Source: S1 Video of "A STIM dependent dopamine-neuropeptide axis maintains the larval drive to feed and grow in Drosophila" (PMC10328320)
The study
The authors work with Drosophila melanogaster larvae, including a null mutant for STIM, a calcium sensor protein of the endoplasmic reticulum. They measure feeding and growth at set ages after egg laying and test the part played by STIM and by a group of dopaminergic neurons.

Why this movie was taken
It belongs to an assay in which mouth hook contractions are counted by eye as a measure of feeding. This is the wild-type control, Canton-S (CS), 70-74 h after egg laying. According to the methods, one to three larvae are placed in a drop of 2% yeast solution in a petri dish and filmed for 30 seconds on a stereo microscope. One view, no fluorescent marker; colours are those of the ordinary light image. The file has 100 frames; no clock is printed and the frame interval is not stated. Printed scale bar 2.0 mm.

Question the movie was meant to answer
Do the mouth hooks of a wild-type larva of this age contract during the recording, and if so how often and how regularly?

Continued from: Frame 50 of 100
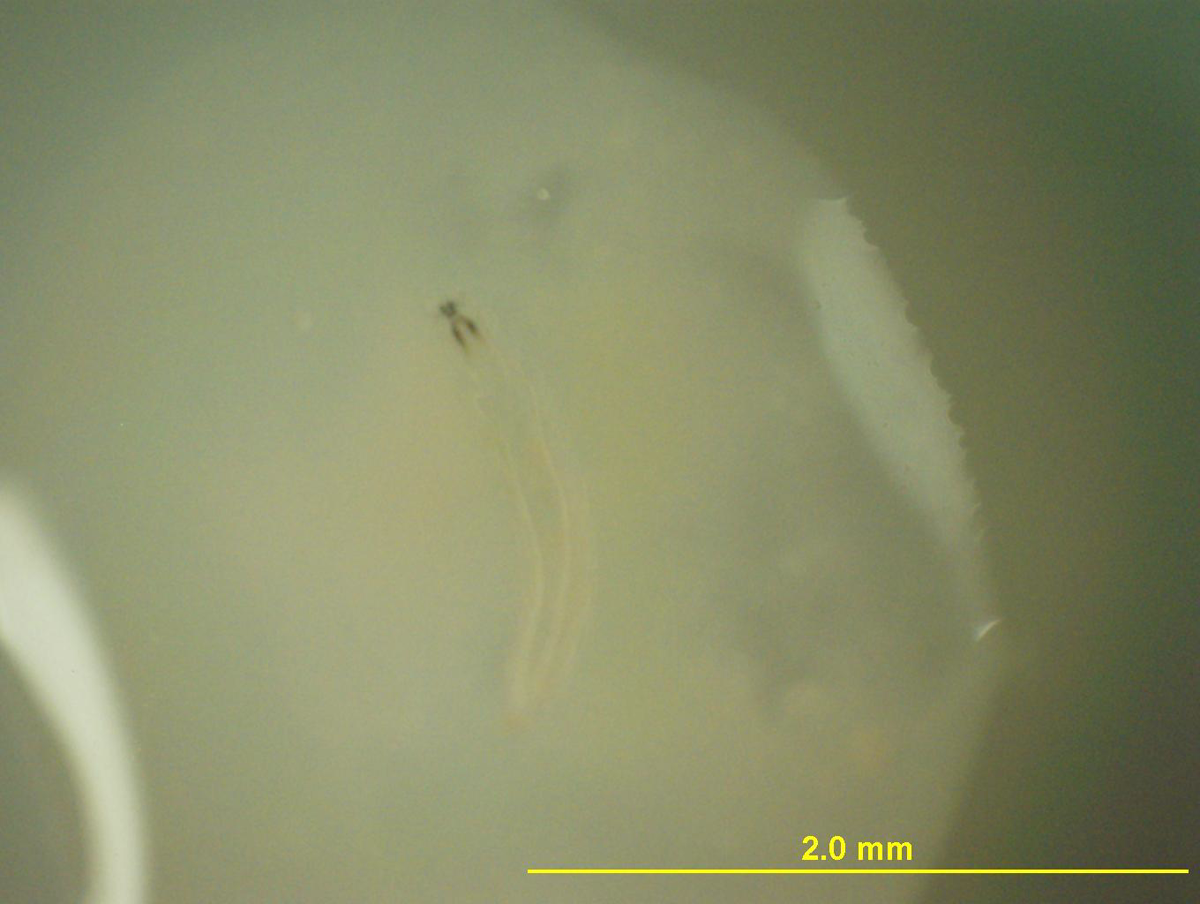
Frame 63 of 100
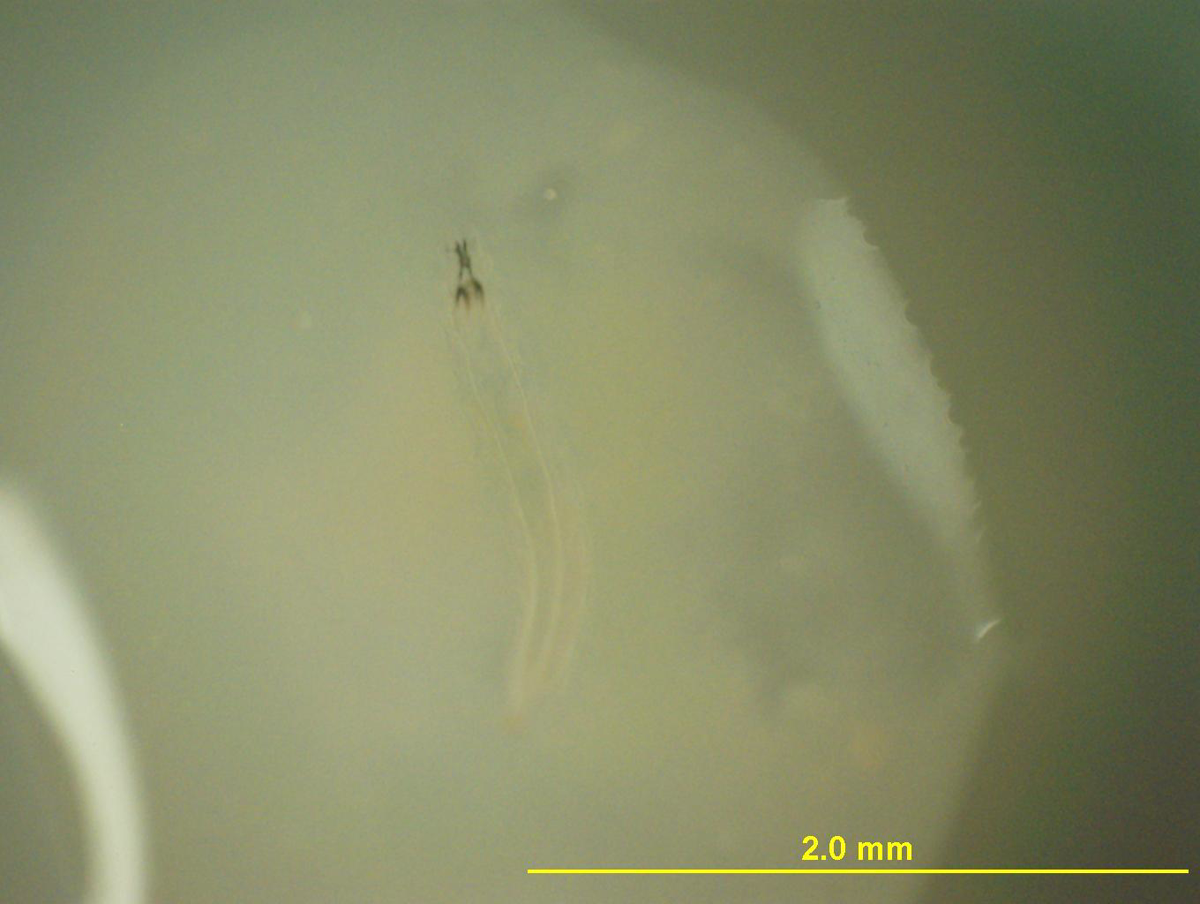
The larva keeps opening and closing its hooks while straightening and lengthening its front body. The hooks, compact at frame 50, open by 52, spread at the tips at 55, fold at 56-57, are straight at 58-60, fold again at 61-62 and are extended by 63. The two new closures begin at 56 and 61, five frames apart, after a longer gap of about eight frames from the start of the last closure.

Beneath this, the rear of the feeding skeleton moves forward by roughly 0.2 mm up to 61 while the tail stays in place and the tracheal trunks straighten. Front longitudinal muscles probably relax, letting internal pressure extend the head, rather than the larva crawling.

Hook and skeleton movements keep the order seen in the first strokes. The hooks fold when the skeleton is furthest forward, at 56 and 61, stay folded as it draws back by about 0.07 mm, and are open again at the rear of the stroke, at 58 and 63. Depressors and retractors thus probably act nearly together, and the hooks reopen before the next protraction.

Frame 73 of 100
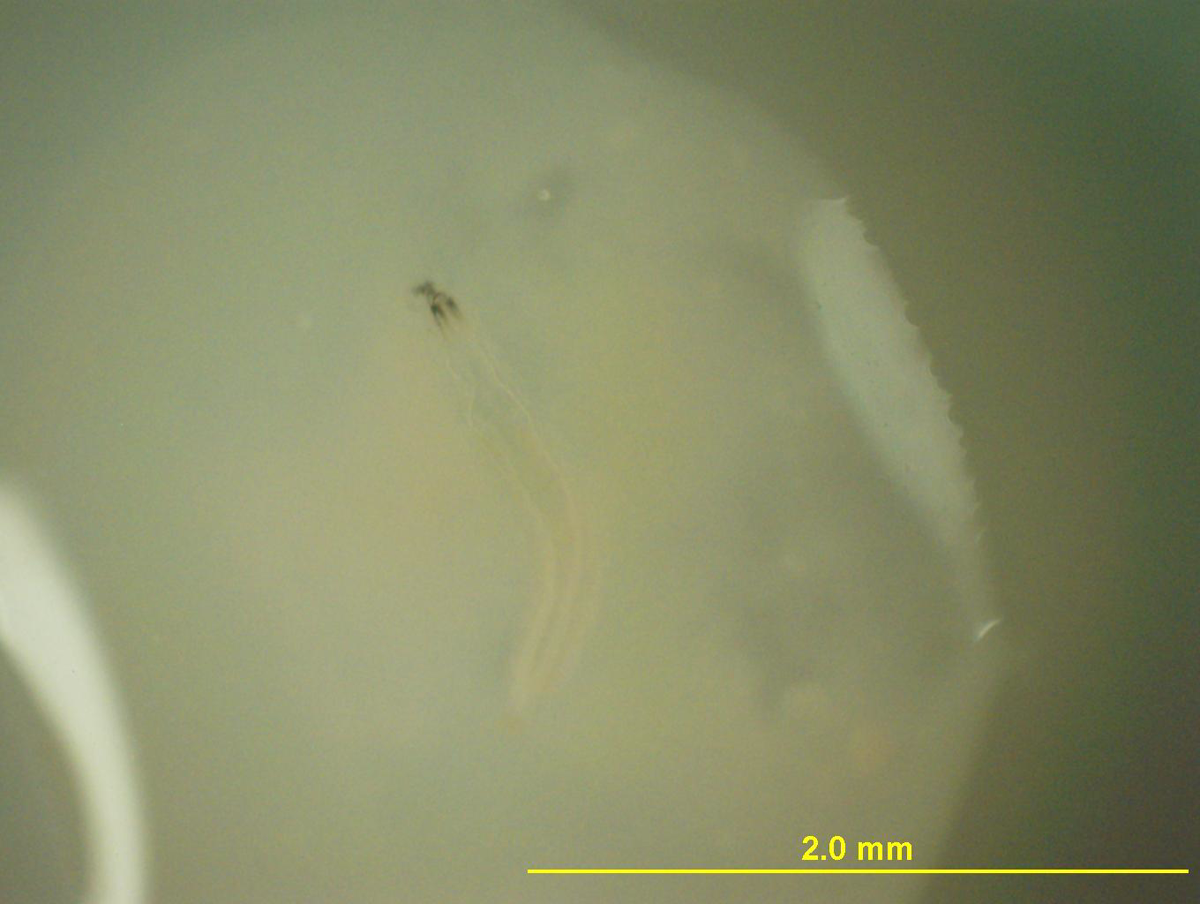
The larva makes two more feeding strokes at the earlier pace, then bends its front body inward and draws its head back with the hooks held closed. The hooks are spread at frame 65, folded at 66, partly reopened at 67, straight at 68-69 and spread at 70. They turn sideways at 71 and are fully folded at 72-73. Closures at 56, 61, 66 and 71 thus begin five frames apart, the most regular run so far.

The order within a stroke holds. The skeleton is furthest forward at 65 and 70, the hooks fold one frame later as it starts back, they are open again when it is furthest back (63, 68), and it advances with them open. This suggests depressors fire as protraction gives way to retraction and elevators act before the next protraction.

From 71 to 73 the head retreats about 0.12-0.16 mm and the front trachea buckles, so anterior longitudinal muscles probably contract, more on the inner side. The tail stays put. The hooks do not reopen in any frame from 71 to 73, so this is one closure, already held longer than in the preceding strokes.

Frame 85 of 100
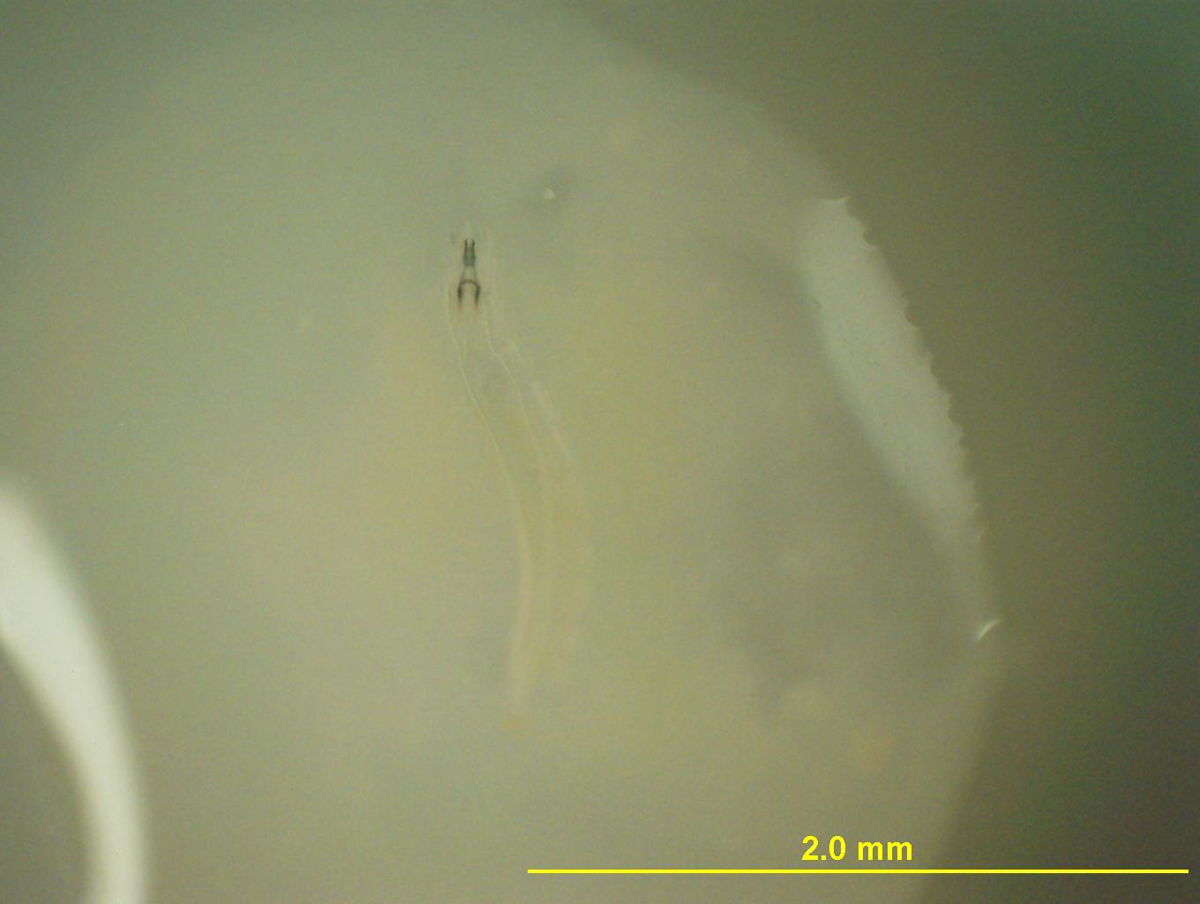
The larva holds its hooks closed to the end of the inward bend, then stretches its front body and makes two quick closures. The head draws back another 0.17 mm to frame 76, then the rear of the feeding skeleton advances about 0.2 mm by 85, and its axis swings outward roughly 40°, mostly by 81. The tail stays put and the tracheal trunks lose their buckles, so front longitudinal muscles probably relax while internal pressure extends the head.

The hooks are compact in every frame from 73 to 76 and open at 77-80, so the folding that began at 71 is one long hold of about six frames, not two strokes. They are short at 81, open at 82, short again at 84 with the tips splayed, and long, straight and parallel at 85. The interval from 71 to 81 is twice the usual spacing, and that from 81 to 84 is shorter, so the rhythm is uneven here.

The long hold fits the stroke order: the hooks fold at full reach, stay folded while the head retreats, and reopen only after it is furthest back. A larger body-wall retraction therefore comes with a longer closure, perhaps because the two circuits are coupled.

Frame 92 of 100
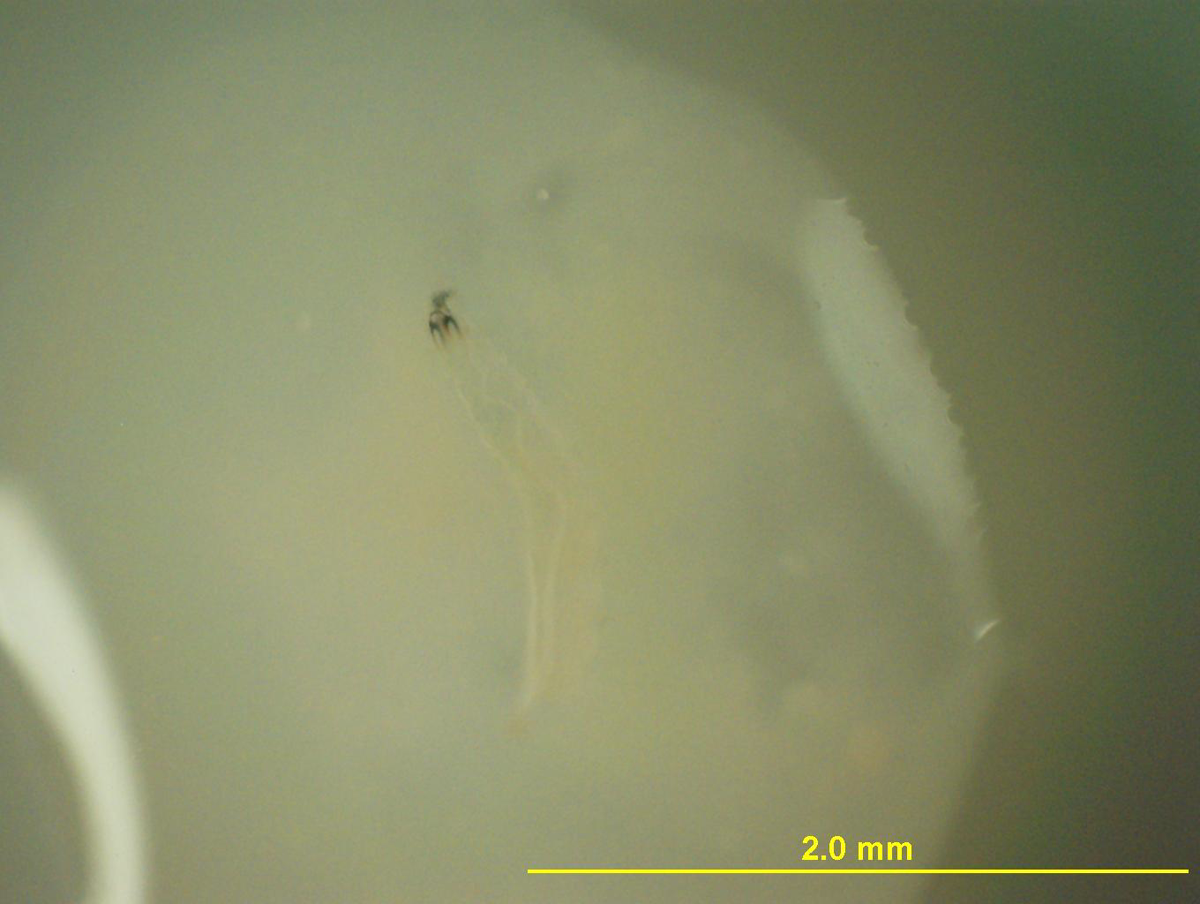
The larva reaches forward three times in quick succession, then closes its hooks while bending its front body inward. The feeding skeleton is forward at frames 86, 88 and 90 and back at 87 and 89, moving roughly 0.06-0.15 mm in each step. This two-frame alternation is faster than the earlier five-frame stroke and is close to the limit of what the sampling can resolve.

No clear folding accompanies these reaches; the tips diverge at 86, one hook tip turns aside at 88, and the visible skeleton stays near 0.18 mm. Reaching can thus occur without a countable closure, or closures may fall between frames. The hooks are compact at 91 and folded at 92, one contraction. Mouth hooks are known to rotate dorsoventrally, so sideways folding probably reflects head roll: the feeding skeleton looks symmetrical at 85-90 but skewed at 91-92. Without roll, flexion appears mainly as shortening, as in many earlier strokes.

The tracheal trunks kink behind the head by 89-90, before the head turns and moves about 0.15 mm by 92, while the tail holds. Anterior longitudinal muscles therefore probably shorten first on both sides, then more strongly on the inner side.

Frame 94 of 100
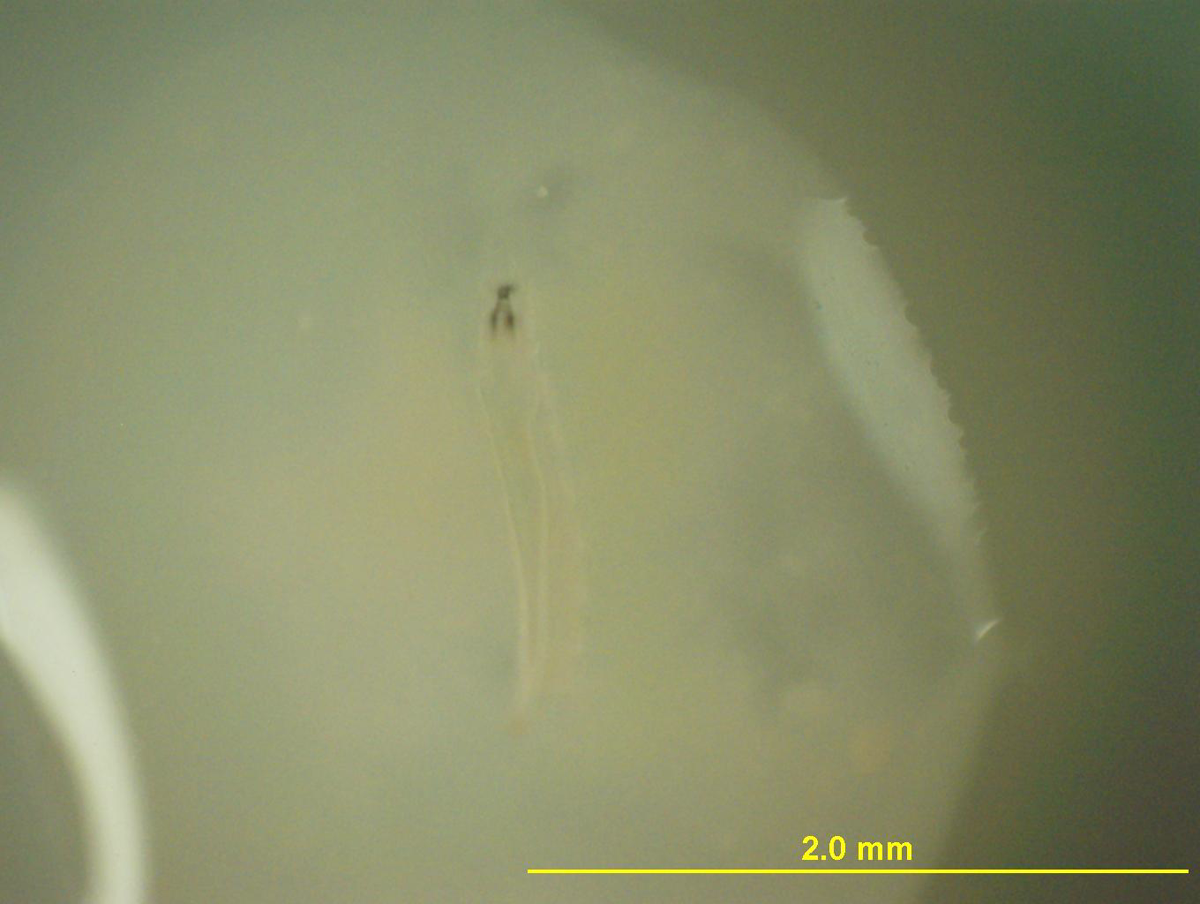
The larva holds its hook closure, then throws its head back out of the inward bend. The hooks that folded by frame 92 are still compact and angled at 93 and 94, and the visible skeleton stays near 0.14 mm throughout, so I count this as one contraction lasting about four frames (91-94). As at 71-76, the closure is longer than in an ordinary stroke and coincides with a large retraction of the front body.

The steering reversal is abrupt. The head draws back only about 0.03 mm by 93, while the curve of the tracheal trunks shifts forward, then swings outward by roughly 0.17 mm and turns about 25-30° in the next frame. The trunks straighten and the tail stays put, so inner longitudinal muscles probably relax as outer ones contract, helped by internal pressure.

The feeding skeleton also looks more symmetrical at 94, which fits the head roll proposed earlier being partly undone. Some hook asymmetry remains, so roll is not fully resolved.

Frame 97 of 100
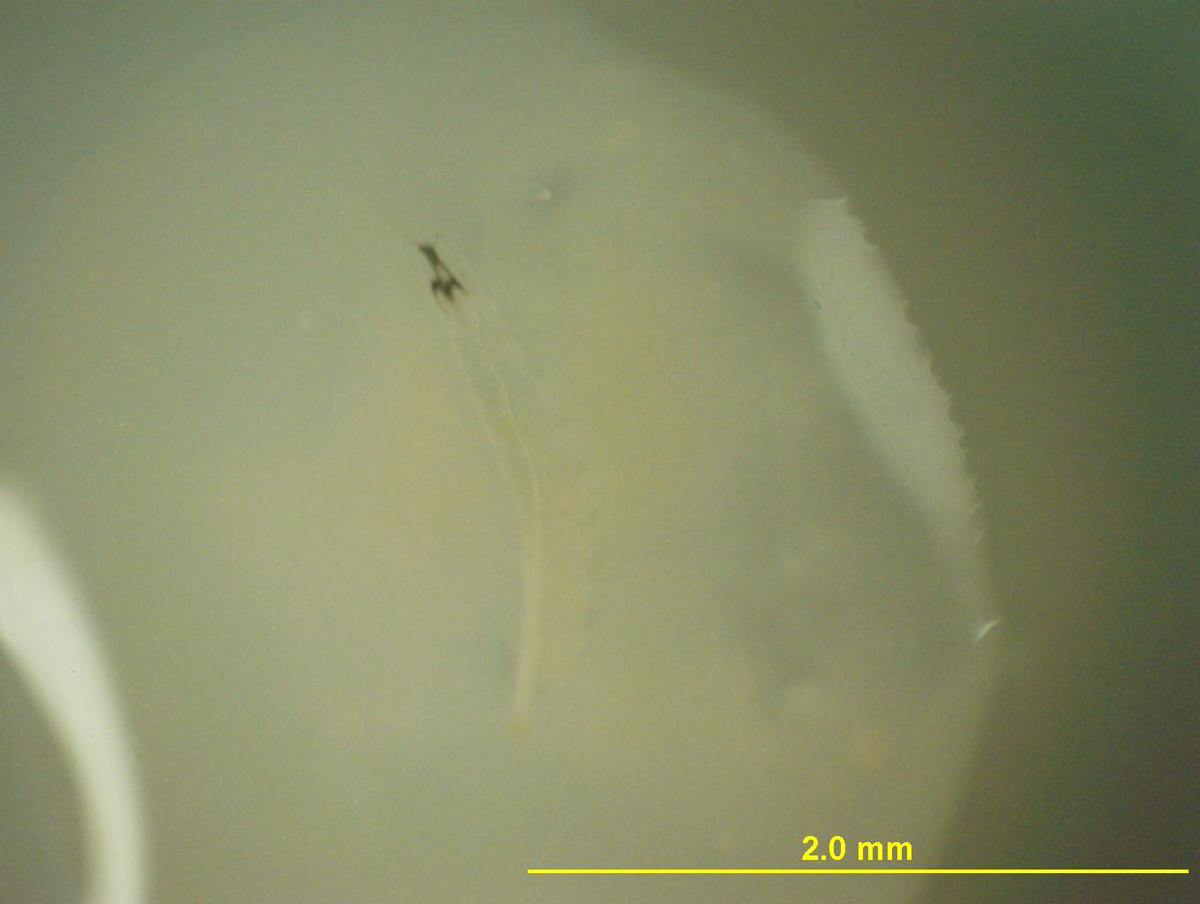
The larva reopens its hooks and makes another contraction during a forward reach, then bends its front body back toward the inner side of its curve. The hooks are straight and parallel at frame 95, folded sideways at 96 and extended again at 97. The closure of 91-94 had therefore ended by 95, and 96 is a separate stroke, beginning five frames after the last. It shows folded in only one frame, so a slightly briefer closure could fall between frames.

The skeleton's rear advances about 0.14 mm from 95 to 96, where it is furthest forward, so folding at full reach fits the usual stroke order. At 96 the skeleton behind looks fairly symmetrical despite sideways hooks, which weakens my claim that head roll alone explains such folding.

From 96 to 97 the head turns roughly 30° with the tail fixed, so inner-side longitudinal muscles probably contract. Smoother anterior tracheae suggest the front body is also extended.

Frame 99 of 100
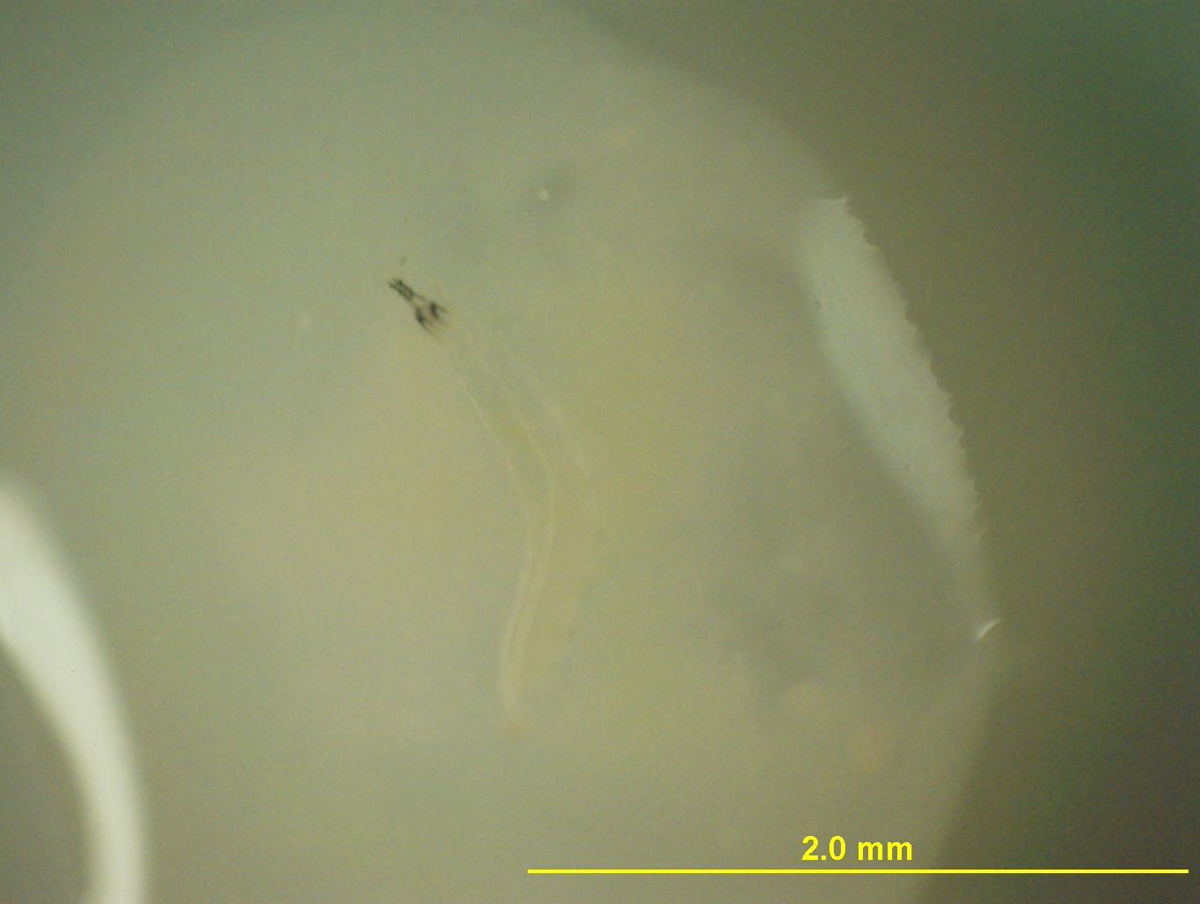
The larva draws its head back and deepens its inward bend while its hooks stay open, so this withdrawal is probably more steering than feeding. The feeding skeleton's rear retreats about 0.08-0.09 mm between 97 and 98, and its axis turns roughly 10-15°. The turn then slows, with little further retreat by 99. The midbody bows outward by 0.06-0.08 mm while the tail shifts only about 0.03 mm, so inner longitudinal muscles probably contract, and skeleton retractors may add to the withdrawal.

The hooks are extended at 97 and straight, parallel and separate at 99. The tip looks slightly sideways at 98, but the visible skeleton keeps its full length, so this is not a contraction. Open hooks during a withdrawal depart from the usual stroke, in which they stay folded while the head retreats; bending can therefore carry the head back without a hook closure. With the last clear closure at 96, a five-frame rhythm would place the next at about 101, so its absence here is not evidence of a pause.

